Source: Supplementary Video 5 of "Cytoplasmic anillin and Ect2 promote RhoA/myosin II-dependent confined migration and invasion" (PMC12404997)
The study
The authors let cancer cells migrate through narrow collagen I-coated PDMS microchannels, and in other settings, and test what the cytokinesis scaffold protein anillin and its partner Ect2 do in interphase cells.

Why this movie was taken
It is part of the experiments on nuclear size and anillin localisation. One live human HT-1080 fibrosarcoma cell, held in extended G1/S by serum withdrawal then hydroxyurea, enters and migrates in a confining channel (10 µm wide, 3 µm high by the paper's definition; 200 µm long). Top: GFP-anillin (wild type, labelled GFP-ANLN), green. Bottom: the same field, NLS-mCherry, red, a nuclear marker; a fall in nuclear signal with a rise in cytoplasmic signal is scored as nuclear envelope rupture. Confocal imaging; exposure was raised uniformly to show weaker signal. Printed clock (hh:mm:ss) 00:00:00 to 01:28:12, consistent with 108 s intervals. Scale bar 10 µm.

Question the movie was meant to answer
Where is anillin in the cell over time during channel entry and migration, and how, if at all, does this relate to nuclear envelope integrity?

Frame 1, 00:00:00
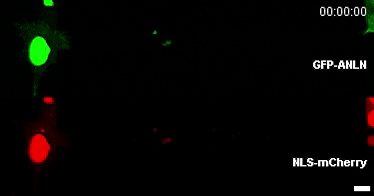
This HT-1080 cell is in interphase and still holds nearly all its anillin inside an intact nucleus. Anillin is a scaffold that binds F-actin, myosin II, septins and RhoA. In dividing cells it organises the contractile ring, together with Ect2, the exchange factor that activates RhoA. In interphase, both are known to be imported into the nucleus, which keeps them away from the cortex. A 3 µm-high channel challenges that separation: the nucleus is the cell's largest and stiffest organelle and must flatten and narrow to enter, which can strain the envelope until it ruptures. The experiment asks whether anillin then reaches the cytoplasm and cortex. The G1/S hold makes mitosis, with its normal envelope breakdown, an unlikely route.

Here GFP-anillin fills the same oval nucleus as NLS-mCherry and only faintly marks the cytoplasm, so import and the envelope barrier are both working. The cell is spread outside the channel, with a short, broad protrusion already about 7 µm inside it and a thin process along the outer wall. The nucleus, roughly 13 by 19 µm, has a small bulge on its channel-facing side, probably the first sign of it being pulled or pushed inward. Both nuclear signals look saturated, so small losses could go unseen. Two small fragments carrying both labels already lie in the channel far ahead of the cell, so they are not part of it; they may be remnants of an earlier cell.

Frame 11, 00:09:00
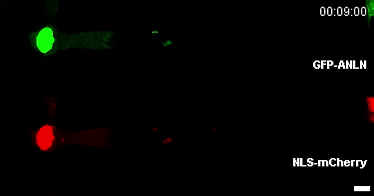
The cell commits to the channel by sending its cytoplasm in first, while its nucleus stays at the entrance with anillin still inside. Its thin rear process retracts within about five minutes, and the front advances faster once most of it is gone, from roughly 2 to 4 µm/min. Actin-driven protrusion probably supplies the advance, with rear contraction helping. The lamella now spans the channel, with its edge leading along the walls.

The nucleus moves level with the channel axis but has not squeezed in. Its bulge smooths out, weakening my reading of early inward strain, and its smaller outline (about 11 by 16 µm) may reflect rounding as the cell unspreads.

No rupture is evident: NLS-mCherry stays nuclear and only dim in the lamella, though saturation could hide a small leak. GFP-anillin is faint there too, but it is concentrated in a thin band at the front edge, about 1.2 to 1.4 times the lamella behind it, where NLS-mCherry shows no matching band. A small cytoplasmic anillin pool therefore probably already binds cortical actin or membrane at the leading edge, before the nucleus is strained by the channel.

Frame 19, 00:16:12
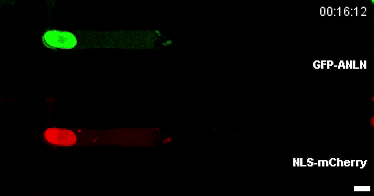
The cell now brings its nucleus into the channel, and the nucleus deforms heavily without a clear sign of rupture. Entry is late and quick: the nucleus barely moves until about 00:12:36, then its front jumps roughly 13 µm in under four minutes while its rear gains only 2 to 3 µm. An oval about 11 µm long along the channel becomes a capsule about 20 by 11 µm. This stretch suggests forward pulling, perhaps with rear contraction pushing. The cell front keeps advancing at about 4 µm/min.

Both nuclear signals dim in places. NLS-mCherry dims mainly in the leading part, with a step exactly where the nucleus crosses the entrance, so vertical flattening under the 3 µm roof probably explains this better than leakage. Lamellar GFP-anillin does not rise and lamellar NLS-mCherry brightens by only about a fifth, which still leaves room for a small leak.

GFP-anillin also forms thin arcs just behind the nucleus, without an NLS-mCherry match. They are clear by 00:12:36, while the nucleus is still outside, and persist as it squeezes in. A small cytoplasmic pool is probably bound to contractile rear cortex, so some cortical anillin does not seem to require rupture.

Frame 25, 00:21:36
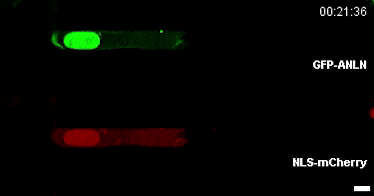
The cell's nuclear barrier now appears to have failed as the whole nucleus moves into the channel. The leak opens abruptly between 00:18:00 and 00:19:48: NLS-mCherry falls in the nucleus while rising ahead of and behind it, doubling in the lamella by 00:21:36. Bleaching cannot explain that rise, and the nuclear outline lengthens only slightly, so flattening is a poor explanation too.

Anillin behaves differently. Its nuclear signal stays mostly saturated, hiding any loss, and the lamella brightens by only about a quarter, but the rear arcs become a strong crescent at the trailing cortex, unmatched by NLS-mCherry. Escaped anillin is probably captured there by actomyosin or active RhoA. Because faint arcs preceded clear leakage, existing cytoplasmic anillin may contribute.

The nucleus advances roughly 13–15 µm but the cell rear only about 6 µm, opening the gap between them. Forward pulling could explain this, although rear contraction may also push cytoplasm and nucleus forward.

The cell front meanwhile reaches the two fragments that lay in the channel. It passes the one on the side wall and carries the other at its leading edge, so bright frontal spots seen in both channels are foreign material, not anillin recruitment.

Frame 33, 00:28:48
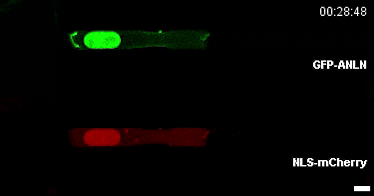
The cell now migrates fully inside the channel, with anillin held at its trailing cortex and its nuclear leak apparently no longer growing. From about 00:25 nuclear NLS-mCherry stops falling and brightens slightly, while the lamella dims a little. This probably means the rupture is resealing and import is resuming, but the change is small. The nucleus stays about 23 µm long, so it has stopped deforming visibly.

GFP-anillin sharpens from a diffuse rear crescent into a thin, bright bracket, still without an NLS-mCherry match. Retention by actomyosin, membrane or active RhoA could compact it there even without further leakage. The front, nucleus and rear advance about 13, 13 and 11 µm, more evenly than during entry, so rear contraction is plausibly keeping pace with protrusion.

Ahead of the nucleus, the cell develops a waist whose edges carry about twice the GFP-anillin of its centre, with no such difference in NLS-mCherry, so this is probably tensioned lateral cortex. The bright spot at the front edge has both labels because it is the fragment the cell picked up, so it says nothing about frontal anillin; the earlier GFP-only front band, seen before contact, still does.

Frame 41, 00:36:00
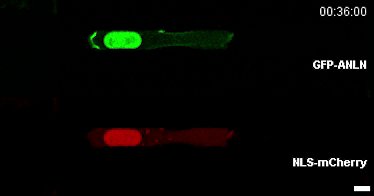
The cell appears to be repairing its nuclear barrier while it keeps migrating. Nuclear NLS-mCherry brightens progressively as the lamellar signal dims, which strengthens the case for resealing and renewed import; bleaching cannot explain a nuclear gain. Other work on HT-1080 cells reads the same return of an NLS reporter as envelope repair (PMC5896979). Lamellar GFP-anillin stays level rather than falling with NLS-mCherry, so any re-import of cytoplasmic anillin is too small to see here, and near-saturation limits what its nuclear signal can show.

The rear anillin bracket also persists at similar brightness, so anillin bound to the trailing cortex outlasts the period of obvious leakage. Actomyosin, membrane or active RhoA could retain it, but these frames cannot show whether individual molecules stay or exchange.

The rear and nucleus each advance about 13 µm and the front about 15 µm, with the nucleus keeping its capsule shape. Rear retraction thus nearly matches protrusion, as expected if contraction supports steady movement. The waist travels forward with the cell, so it reflects cell shape rather than a fixed channel constriction. The wall fragment stays put while the cell slides past it.

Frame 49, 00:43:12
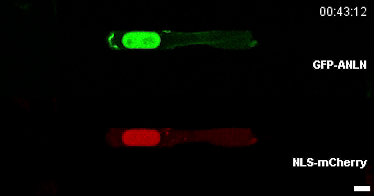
The cell keeps migrating with its rear anillin in place, while recovery of its nuclear barrier seems to level off. Nuclear NLS-mCherry no longer brightens clearly and the cytoplasm dims only slightly, so import may be near balance or masked by mild bleaching; no new rupture is evident. GFP-anillin stays concentrated in the nucleus, sparing patches that are probably nucleoli.

The trailing anillin bracket becomes thinner and patchier but moves with the cell rear and keeps about the same total signal. Local clustering in actomyosin fits this better than loss, although its brightest parts are saturated. Fine GFP-anillin lines along the waist remain visible without an NLS-mCherry match, supporting a weaker lateral cortical pool.

The front advances about 14 µm and the nucleus and rear about 11 µm each, so the cell stretches slightly and its nucleus and rear move together. The wall fragment now creeps forward about 4 µm as the cell's side passes over it, so the cell surface grips it enough to drag it, as friction or adhesion between membrane and wall material would.

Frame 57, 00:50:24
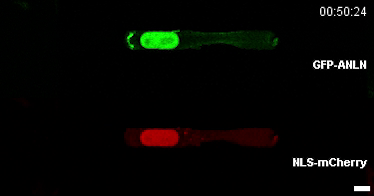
The cell has settled into steady migration, with its nuclear barrier holding and anillin still at the rear. Nuclear and cytoplasmic NLS-mCherry change little, so the small remaining cytoplasmic signal probably reflects a near balance of import and export or leak, not a new rupture. The nucleus keeps its capsule shape.

The rear GFP-anillin bracket switches between patchy and nearly continuous, so its patchiness is not progressive loss. Local rearrangement of actomyosin or focus changes could explain it; the anillin itself persists about 30 minutes after clear leakage. Its middle bulges rearward and its arms point forward, as expected for a rounded contractile rear cortex. Faint cytoplasm extends a short way behind it, most visibly at the corners, which probably drag along the walls.

Nucleus and rear each advance about 12 µm and the front about 13, so rear retraction nearly matches protrusion. The cell drags the wall fragment forward another 6 µm or so, until the nucleus catches up with it.

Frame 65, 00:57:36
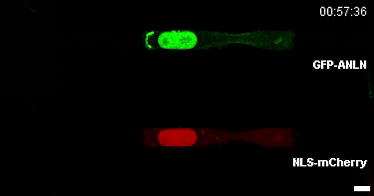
The cell keeps migrating behind a persistent anillin-rich rear, with no sign of a new rupture. Rear, nucleus and front each advance about 11 µm, so retraction matches protrusion. NLS-mCherry stays nuclear, with weak cytoplasmic signal; any slight dimming of the nucleus lacks a matching cytoplasmic rise.

The GFP-anillin bracket keeps its spacing from the nucleus and its rounded shape, with thin membrane trailing at the corners. This fits a contractile cortex pulled taut across the rear.

At the front, the cell now overtakes the fragment it had carried and extends lamella about 10 µm past it. The newly exposed leading edge shows no clear GFP-anillin band of its own, so cortical anillin is at this moment a feature of the rear and the waist rather than the front. The waist narrows from both walls, from about 6 to 5 µm, edged by faint GFP-anillin, consistent with lateral cortical tension. The nucleus slides past the nearly stationary wall fragment without visible deformation.

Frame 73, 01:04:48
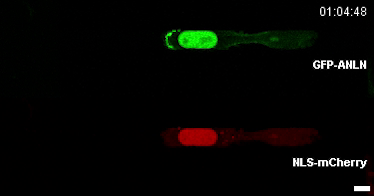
The cell picks up slightly from its previous pace, with its anillin-rich rear still retracting alongside the nucleus and its barrier apparently intact. Bracket and nucleus each advance about 13 µm, mostly in the second half, and the front about 14–15 µm. NLS-mCherry stays nuclear without a cytoplasmic rise, so anillin's rear localisation still does not need ongoing leakage.

A faint tail behind the GFP-anillin bracket grows from about 1.5 to 3 µm and tapers, fitting membrane drawn out by rear adhesions as the contractile cortex moves ahead. Spots that seem to link the bracket to the nucleus along one wall are not newly recruited anillin: they are the stationary wall fragment, uncovered as the rear of the nucleus moves past it.

The fragment the front overtook drifts about 3 µm backward while the lamella advances over it. Retrograde flow of cortical actin beneath the membrane could carry it, as it does particles stuck to other migrating cells, but this is a guess. The waist travels forward and shortens, its edges still faintly lined by GFP-anillin.

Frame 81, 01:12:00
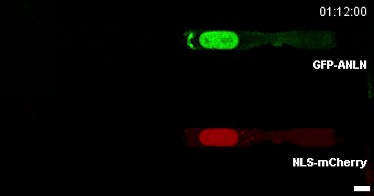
The cell keeps pulling its anillin-rich rear forward with its nucleus and shortens slightly. Bracket and nucleus each advance about 14 µm at a near-constant 1.9 µm/min, while the front gains only about 11–12 µm in uneven steps. Protrusion is thus intermittent while rear retraction is smooth, consistent with sustained rear contractility. NLS-mCherry shows no new leak; its small dots ahead of the nucleus lack clear GFP-anillin partners and are probably vesicles, perhaps lysosomes.

The GFP-anillin bracket becomes nearly continuous, then shorter and broken again, fitting cortical rearrangement. Its rear corner reaches the wall fragment at about 01:08–01:10. The fragment then leaves its resting place and follows the cell forward, probably stuck to the trailing membrane. The new speck behind the bracket is therefore most likely this fragment, not cortex, while the cell's own faint tail is drawn in.

The waist opens along one wall, leaving only a gap on the other. The fragment once carried at the front now lies in that gap, outside the cell body, and creeps about 2 µm forward with it.

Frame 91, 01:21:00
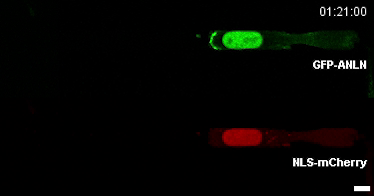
The cell keeps its anillin-rich cortex as the visible rear edge and trails a small speck behind it. The speck lags from the start, slows late and ends about 7 µm behind the cell. It follows on from the wall fragment and has the same balance of GFP and NLS-mCherry, so it is probably that fragment rather than shed cytoplasm or cortex. Because it still moves forward about 7 µm, a strand of membrane too thin to see may tether it to the rear.

The GFP-anillin bracket becomes a more continuous arc reaching along one wall. NLS-mCherry shows no new leak, so existing or recycling anillin could supply it. Bracket, nucleus and front each advance about 13–14 µm, so protrusion and retraction match again. GFP-anillin also forms a weak band just behind the leading edge, without an NLS-mCherry match, so a small frontal cortical pool has returned.

The waist narrows from both walls again, so its opening was temporary. The other fragment slips forward about 6 µm along the wall as the broad part of the cell behind the waist reaches it.

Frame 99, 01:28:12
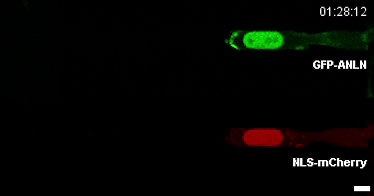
The cell reaches the far end of its channel with its anillin-rich rear still following and its nuclear barrier apparently intact. Its front meets the exit between about 01:24:36 and 01:26:24. Signal there then broadens and brightens in both channels, probably because the lamella is spreading or thickening beyond the walls, although contact with material already outside could contribute. Nucleus and rear advance another 13 µm, so rear retraction continues.

The trailing speck moves about 18 µm and closes its gap from roughly 7 to 2 µm. It now travels faster than the cell, so fluid drawn along behind the cell cannot easily explain it; a stretched membrane tether that recoils and pulls the fragment in is more likely. The GFP-anillin bracket becomes broken and more pointed toward it, as a local pull on the rear would produce.

NLS-mCherry stays nuclear without a new cytoplasmic rise; its slow fade, shared by nuclear GFP, is probably bleaching. Overall, visible rupture during entry coincided with strong rear anillin accumulation, which outlasted recovery by about 45 minutes. However, faint rear arcs and a front band preceded clear leakage, and one cell cannot establish that rupture caused the accumulation.

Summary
Anillin, a cytokinesis scaffold, is normally kept in the interphase nucleus by import. Here, confinement appears to breach that barrier, and more anillin ends up on the rear cortex. At 00:00:00 GFP-anillin and NLS-mCherry share an intact nucleus. The cell sends its lamella in first, with a weak anillin band at its front edge, and faint anillin arcs are clear at its rear by 00:12:36. The nucleus then squeezes in and elongates by about 00:16:12. Between 00:18:00 and 00:21:36 NLS-mCherry falls in the nucleus and doubles in the cytoplasm, indicating rupture, and anillin forms a strong rear crescent. From about 00:25 to 00:43 NLS-mCherry returns to the nucleus, probably through resealing and re-import, then levels off. The cell crosses at about 1.6–2 µm/min, its rear retracting with the nucleus and its anillin bracket rearranging but persisting, and the front reaches the exit by 01:26:24. Sustained rear actomyosin contraction, perhaps supported by anillin, would fit this movement, but neither myosin nor force was measured. Two fragments that lay in the channel beforehand are swept along and make spots in both channels at the front, wall and rear; these are not anillin recruitment.

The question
The movie answers where anillin is clearly, and its relation to envelope integrity only partly. Anillin is mainly nuclear throughout, with a faint cytoplasmic pool. Before rupture it weakly marks the front edge and rear cortex; after rupture it is strong at the rear, lines the waist, and returns weakly to the front late. Frames 00:00:00 and 00:21:36 show the link: nuclear leakage coincides with strong rear accumulation. Frames 00:43:12 to 01:28:12 show the rear pool outlasting nuclear recovery. Rupture therefore seems to amplify a cortical pool that already exists, rather than being required for it. Supplementary Video 1 of the same study fits this: anillin lines an actin-rich rear before the nucleus enters. Cause is unproven: nuclear GFP is saturated early, a small undetected leak is possible, and this is one cell without an unruptured comparison.

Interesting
1. Rear anillin persists about an hour after obvious leakage. The cortex may keep a lasting record of rupture, or a steady cytoplasmic supply may maintain it. Persistence is certain, mechanism not. Photobleach the bracket, or photoconvert nuclear anillin before entry and follow it.

2. NLS-mCherry doubles in the cytoplasm and then partly clears, while lamellar GFP-anillin rises by only about a quarter and stays there. Anillin's larger size, nuclear binding or rapid rear capture could limit its spread. Confidence is moderate, because exposure differs and saturation hides nuclear loss. Repeat without saturation, using a size-matched NLS reporter and an anillin mutant unable to bind cortex.

3. A waist ahead of the nucleus travels, opens and narrows again, with anillin along its edges, while the rear advances more smoothly than the front. Lateral cortical tension may squeeze the cell there, as a weak analogue of a furrow. The shape is clear; the tension is a guess. Image myosin II and a RhoA sensor, cut the edges by laser, and deplete anillin or Ect2.

